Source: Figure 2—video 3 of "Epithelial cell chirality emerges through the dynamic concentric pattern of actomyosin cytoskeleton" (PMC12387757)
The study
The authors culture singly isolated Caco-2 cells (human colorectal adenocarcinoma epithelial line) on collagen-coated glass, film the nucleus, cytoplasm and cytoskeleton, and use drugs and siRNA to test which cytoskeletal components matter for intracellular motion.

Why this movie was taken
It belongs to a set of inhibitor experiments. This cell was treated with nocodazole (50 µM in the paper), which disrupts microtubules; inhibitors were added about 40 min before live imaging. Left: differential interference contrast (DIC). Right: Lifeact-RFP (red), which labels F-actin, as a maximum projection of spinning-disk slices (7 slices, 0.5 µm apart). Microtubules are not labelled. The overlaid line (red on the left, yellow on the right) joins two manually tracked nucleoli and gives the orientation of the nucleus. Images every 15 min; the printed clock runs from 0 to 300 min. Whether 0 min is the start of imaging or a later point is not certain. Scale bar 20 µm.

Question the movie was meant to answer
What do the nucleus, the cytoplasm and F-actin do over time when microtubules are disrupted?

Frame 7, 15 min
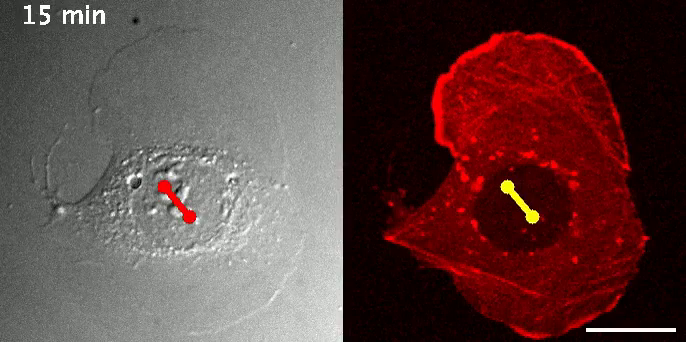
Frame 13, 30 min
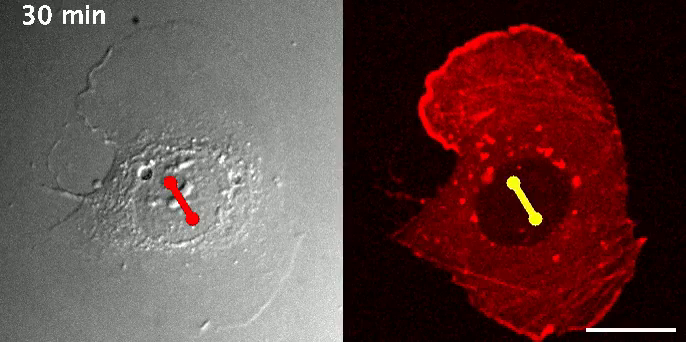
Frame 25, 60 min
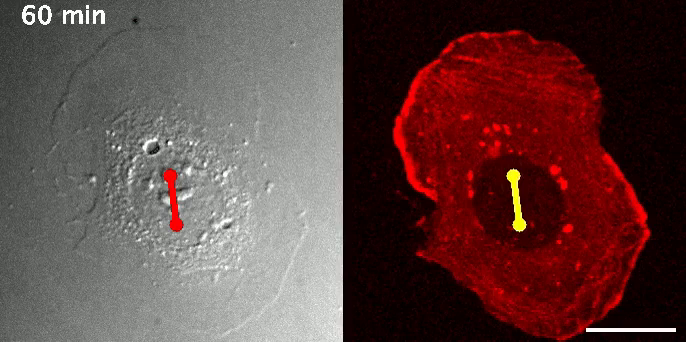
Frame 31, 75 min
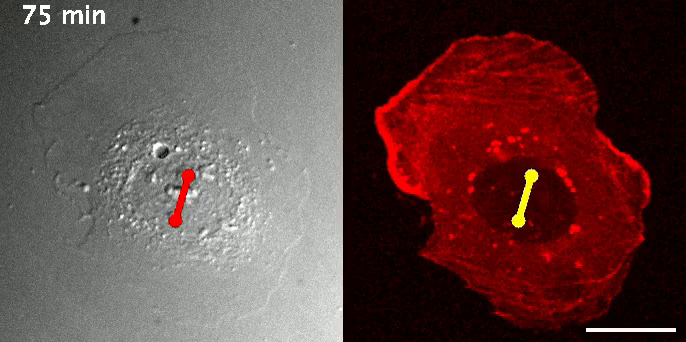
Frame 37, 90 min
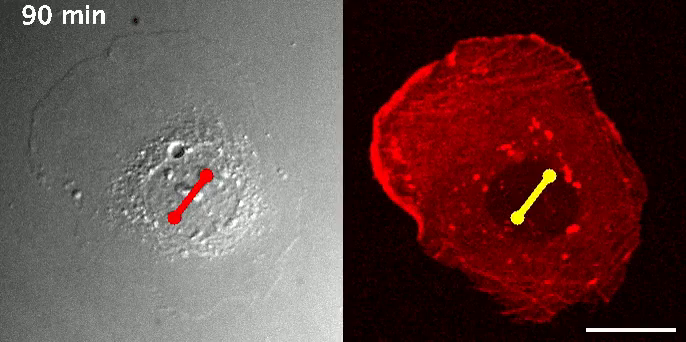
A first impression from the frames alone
The protrusive front travels around the cell opposite to the nuclear rotation. Seen: the main dense rim starts on the lobe beside the concave margin and ends on nearly the opposite side, shifting counterclockwise while the nucleus turns clockwise. It moves mainly at 15-90 and 180-300 min and continues through the nuclear pause. Inference: this may be a lateral actin wave with its own handedness, a mechanical counterpart of the inner swirl, or chance wandering of polarity. Since progress of the front and the nucleus is not synchronous, simple torque balance is weakly supported. One cell cannot establish handedness.

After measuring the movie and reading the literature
Cell-edge protrusion circles opposite to nuclear spin
In three of six filmed gut-epithelial cells (one untreated, one without microtubules, one with myosin II inhibited), the zone where the cell edge pushes outward travelled counterclockwise for part of the film, opposite to the clockwise nucleus, but three cells cannot show that this direction is fixed.

What could not be shown comes first. A fixed handedness needs many cells; I have six, one per condition. Three travel counterclockwise and three have no significant direction. Three agreeing is expected by chance one time in four, and the other three lean weakly clockwise in short-lag correlation. Only the untreated cell survives correction for six tests. Handedness is therefore open.

What is seen: in this nocodazole-treated Caco-2 cell the nucleus turns 247 deg clockwise while the bright, advancing lamellipodial rim moves from 114 deg at 15 min to 315 deg at 300 min, counterclockwise. It moves in two spells, about 13 deg/h before 165 min and 84 deg/h after. Edge velocity has a counterclockwise index of +0.35 to +0.38 (p=0.010-0.030), stable to threshold and centre; rim Lifeact is weaker (p=0.028-0.113). Four of 20 steps go backwards, and in the strict nuclear pause the rim barely moved, so the first reader's claim of travel through the pause is not confirmed.

The front is not confined to nocodazole. In the untreated cell, round at 120 min, a lower-left lobe travels under the cell and up the right side with retraction behind it (p<0.003). In the blebbistatin cell the edge index stays +0.34 (p=0.013-0.018) while the nucleus turns about 10 deg in nearly seven hours. Neither cell shows direction in its first hours, although both nuclei were then turning. The CK666 cell, with shrunken lamellipodia, rotates its nucleus 369 deg without a directed edge wave. One cell each way, this argues against the edge being a simple torque reaction to the inner swirl. Arp2/3 dependence and mechanism are untested. Early motion in the nocodazole cell may be re-spreading into concave margins, and microtubules were still present 0.5 h after drug in the authors' control.

The passages and figures I opened in the paper report nuclear rotation, internal flow and fibre tilt, not edge travel; other figures were not opened. Lateral waves round spreading cells are known, and protrusions circling fibres go both ways. I found no report of a lamellipodial wave opposed to nuclear rotation. This is a new case of a known kind, with handedness as the question worth asking. The test is cheap: edge kymographs of the authors' existing untreated, nocodazole and blebbistatin cells, scoring wave direction blind; equal numbers each way would end the idea.

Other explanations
(1) A wave whose direction is random from cell to cell: not excluded and about as good or better (0.5). Three of three significant cells agreeing has p=0.25 two-sided. All 3 non-significant cells lean CW in lag-1 edge-velocity correlation (CK666 -15, myosin siRNA -15, vinculin siRNA -45 deg per step; weak, 0.08-0.18, untested for significance), and the vinculin cell has a CW streak at about 180-360 min (best shear -80 deg/h, 0.16 of variance against 0.10 CCW), although its spectral index there is +0.12 to +0.15, not significant. (2) Torque reaction or counterflow to the inner swirl: for, opposite sense in the main and untreated cells; against, no step coupling in the main cell, persistence in 1 blebbistatin cell and absence in 1 strongly rotating CK666 cell. Residual cytoplasmic flow under blebbistatin was not measured. 0.1. (3) Re-spreading of a polarised cell into its concave margins: likely for part of 0-90 min in the main cell; the untreated cell was round at 120 min before its lobe travelled. 0.15 as sole cause in the main cell. (4) Drift, centre, threshold or saturation artefact: disfavoured by a check, below 0.03. (5) Specific to nocodazole: against, the untreated and blebbistatin cells do it (2 cells).

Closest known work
Nearest opened: PMC3914813 (passages), which models transient lamellipodia and cites Doebereiner 2006 for lateral waves travelling round the circumference of spreading cells and V-state bulges moving in different directions. Same: lateral edge waves. Left as new: their occurrence in single Caco-2 cells, running against a clockwise nucleus in the same film (3 cells); no handedness in the passages read. PMC10497540 (passages): ruffles rotate around fibres both CW and CCW, which counts against assuming handedness. PMC5736583 (passages): chiral motion of fine protrusions and Dictyostelium, not a lamellipodial edge wave. PMC9922260 (opened by keyword): single-cell actin chirality; no match for lamellipod or protrusion. PMC6705860 (abstract only): actin waves and turns in microglia. PMC12387757 (source): clockwise nucleus and internal flow. Doebereiner 2006 itself was not read.

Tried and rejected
Protrusion-vector angle alone was too noisy (resultant length as low as 0.07). The first untreated-cell run used a wrong scale-bar length; redone at 20 um = 90 px, same result. A check returned no output; rerun as a check. Lagged front-nucleus coupling (+0.49, p=0.04) is one of five lags tried and not claimed. Time windows were chosen after seeing the kymographs. Tests that could not be run: more cells per condition, and handedness in Video 3, Video 4, SMIFH2, formin siRNA and CN03, because all five movie openings were used. Nuclear rotation in the two siRNA movies opened was not tracked.

